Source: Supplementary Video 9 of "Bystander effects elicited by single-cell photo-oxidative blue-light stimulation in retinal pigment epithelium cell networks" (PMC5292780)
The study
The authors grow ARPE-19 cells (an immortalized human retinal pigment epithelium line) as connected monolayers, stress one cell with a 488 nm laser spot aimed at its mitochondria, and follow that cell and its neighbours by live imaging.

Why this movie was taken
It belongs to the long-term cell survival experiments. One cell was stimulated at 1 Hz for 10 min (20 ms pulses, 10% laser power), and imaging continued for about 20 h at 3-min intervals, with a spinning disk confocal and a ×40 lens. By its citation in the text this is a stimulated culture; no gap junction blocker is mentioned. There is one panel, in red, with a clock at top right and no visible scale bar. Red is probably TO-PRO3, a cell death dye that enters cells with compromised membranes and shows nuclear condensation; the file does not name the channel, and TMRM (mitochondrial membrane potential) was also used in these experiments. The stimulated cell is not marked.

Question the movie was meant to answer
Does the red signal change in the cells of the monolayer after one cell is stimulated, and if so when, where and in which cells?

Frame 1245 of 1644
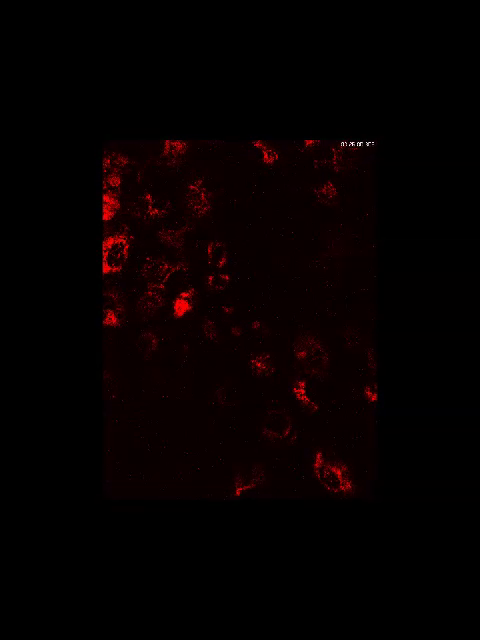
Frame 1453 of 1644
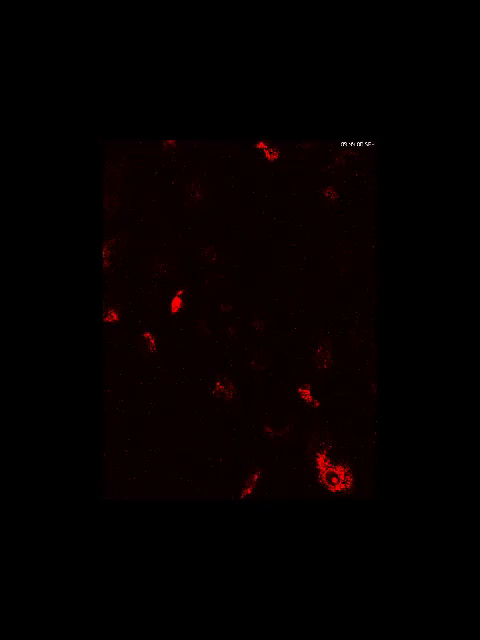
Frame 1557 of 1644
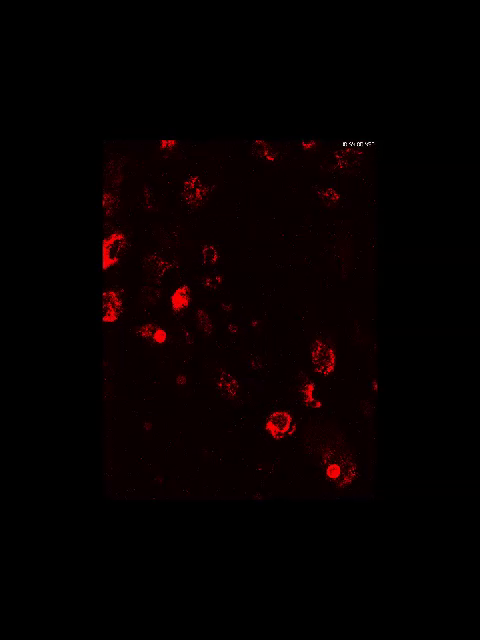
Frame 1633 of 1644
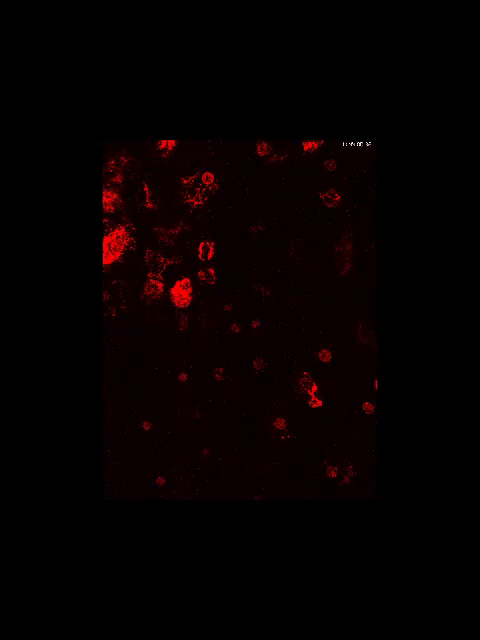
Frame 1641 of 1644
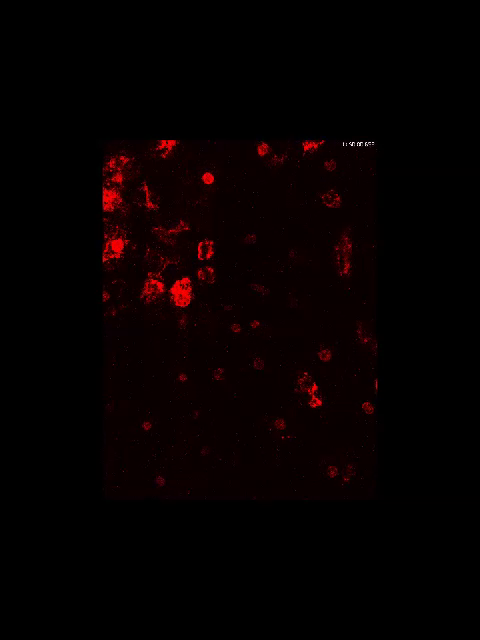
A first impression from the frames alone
One signal moves from mitochondria to a compact nucleus within minutes, then fades. Seen: cells with granular networks and dark or faint nuclei become cells with one bright compact nucleus and few granules (corner cell by 1547, oval cell between 1557 and 1594, upper granular cell between 1633 and 1641). The first bright nuclei are dim by 1633. Established: TO-PRO3 bound to DNA in a dead cell usually stays bright, whereas cationic dyes leave depolarized mitochondria. Inference: one cationic dye may move from failing mitochondria to nucleic acids and then leak out, so a bright nucleus would mark the minutes of mitochondrial collapse and not lasting membrane failure. This matters for any survival count based on this channel.

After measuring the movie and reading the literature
Red dye shifts to nucleus, then fades
In five of the six late-dying retinal cells measured, a red dye left the cell body and lit up the shrinking nucleus within about 6 to 8 minutes, and in the four of these that could be followed the nucleus lost half its brightness in a further 6 to 22 minutes, but other nuclei lit up with no dye store nearby, so where the dye came from is not settled.

What decides the mechanism cannot be tested here: single-dye cultures, separate channels, FCCP and raw unclipped images are missing, and no other opened movie (0 of 3) carries this channel. The one partial test, total signal per cell, was mixed.

What is seen is solid for most cells. Late in the recording, cells with a granular red network lose it over about 6 to 8 minutes while one compact nucleus lights up. I measured six late cells; five show the exchange. With event and control searched in the same way, oval, ring, left and upper exceed all 500 late controls and corner is exceeded by 2. The sixth, the flank cell named by the first reader, has no visible network, so the observation is only partly confirmed. An earlier fixed-window test did not separate corner and ring. The four exchange nuclei followed long enough fall to half brightness in about 6 to 22 minutes; several shrink as they dim.

The first reader's mechanism, one cationic dye moving from failing mitochondria to nucleic acid, is partly supported. For it, totals at the two ends of the switch agree within 17% in five of five cells, and nuclei stain faintly before collapse. Against it, the total rises 14 to 88% above its earlier median before or during the switch in all five, the oval nucleus gains more than its surroundings lose, and three of eight nuclei measured brighten with no visible store. Fresh entry of dye therefore takes part in some cells and may in all. The stimulated nucleus also stayed bright for more than two hours, so fading within minutes is not general. That the network is mitochondrial, that it depolarizes, and why nuclei fade are inferences.

The source paper labels the channel TO-PRO3, notes a cytoplasmic TO-PRO-3 signal without condensed nuclei, and shows granules and then a round nucleus in Fig. 5a. It also stained with TMRM. Fig. 5b appears to show this field, and its 20 h arrows mark dim nuclei, including those of the oval and ring cells; the snapshot of this movie shows the bright phase. The proposed threat to survival counts is thus weak, although the left cell's nucleus did vanish from its position.

The nearest opened paper, PMC6143240, shows that a commercial nucleic acid dye, SYBR Gold, needs mitochondrial potential for its location; designed probes move from mitochondria to nucleoli. What is left as new is the time course in five dying RPE cells in a channel labelled TO-PRO3: a new case of a known kind of behaviour, with its cause open.

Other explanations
1. Two separate events, about 30%: network dye is lost as mitochondria fail while TO-PRO3 enters through a leaky membrane. For: 3 of 8 nuclei brighten without a source; totals rise around the switch in 5 of 5 exchange cells. Against: start-to-end totals agree within 17% in 5 of 5 cells, which would be a coincidence. One channel cannot separate this from transfer.
2. Two dyes in one channel (TMRM-like network, TO-PRO3 nucleus), about 15%: Methods describe triple staining with TMRM. Against: the authors label the channel TO-PRO3, attribute cytoplasmic signal to it, and list separate 561 and 640 nm lines. Not tested.
3. Focus, rounding or detachment as the whole cause, about 5%: slow field-wide changes are real and the rest of the field moves -16 to +19% around events. Against: switches are local and at different times, and 4 of 5 exceed every late control. These may contribute to the total changes and to fading.
4. Bleaching as the cause of fading: not excluded. Half-times differ (6-22 min), and the stimulated nucleus stayed bright for more than two hours, but that was in the first acquisition, perhaps with other settings; the second central nucleus there faded in under 20 min.

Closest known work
Nearest opened: PMC6143240 (passages): SYBR Gold, a commercial cationic nucleic acid dye, sits in mitochondria of living cells, and FCCP before labelling lowers its mitochondrial and raises its non-mitochondrial share. Same: dye class and dependence on potential. Differs: FCCP before labelling, no death time course.
PMC9599583 (passages): PQ moves reversibly from mitochondria to nucleoli as potential falls, also under H2O2. Differs: designed, known single probe; nucleolar; reversible.
PMC8159538 (passages): IVP dyes migrate from mitochondria to nucleolus with CCCP or H2O2. Differs likewise.
PMC3587568 (passages): TMRM released inside neurons spreads through the nucleus. Differs: oscillations at micromolar dye.
PMC5007472 (search result only): live PI death timing in bacteria.
Left as new: the paired network loss, nuclear gain and later fading in a channel labelled TO-PRO3 in 5 dying RPE cells. No hit in ten searches described it.

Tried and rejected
Splice as cause: one restart near 577-580, long before the events. Chance pairing: aligned search, 500 late and 500 mid controls; corner is exceeded by 2 late controls, flank by 84, so flank is dropped from the claim. The earlier fixed-window test failed for corner and ring and is reported. Conservation of total as proof of transfer: rejected, because totals rise 14-88% around the switch and the display clips. Automatic jump counts as death counts: rejected, the detector also fires on moving mitochondria and at the restart. 'Survival counts are wrong': rejected, since Fig. 5b arrows mark faded nuclei; but the left cell's nucleus vanished at its position by about frame 1576, so loss of an occasional dead cell from an end-point count is possible. 'Every death has a bright flash': not shown; faint end nuclei such as (279,44), (334,58) and (182,134) had no bright late flash at a fixed position, though movement could hide one.

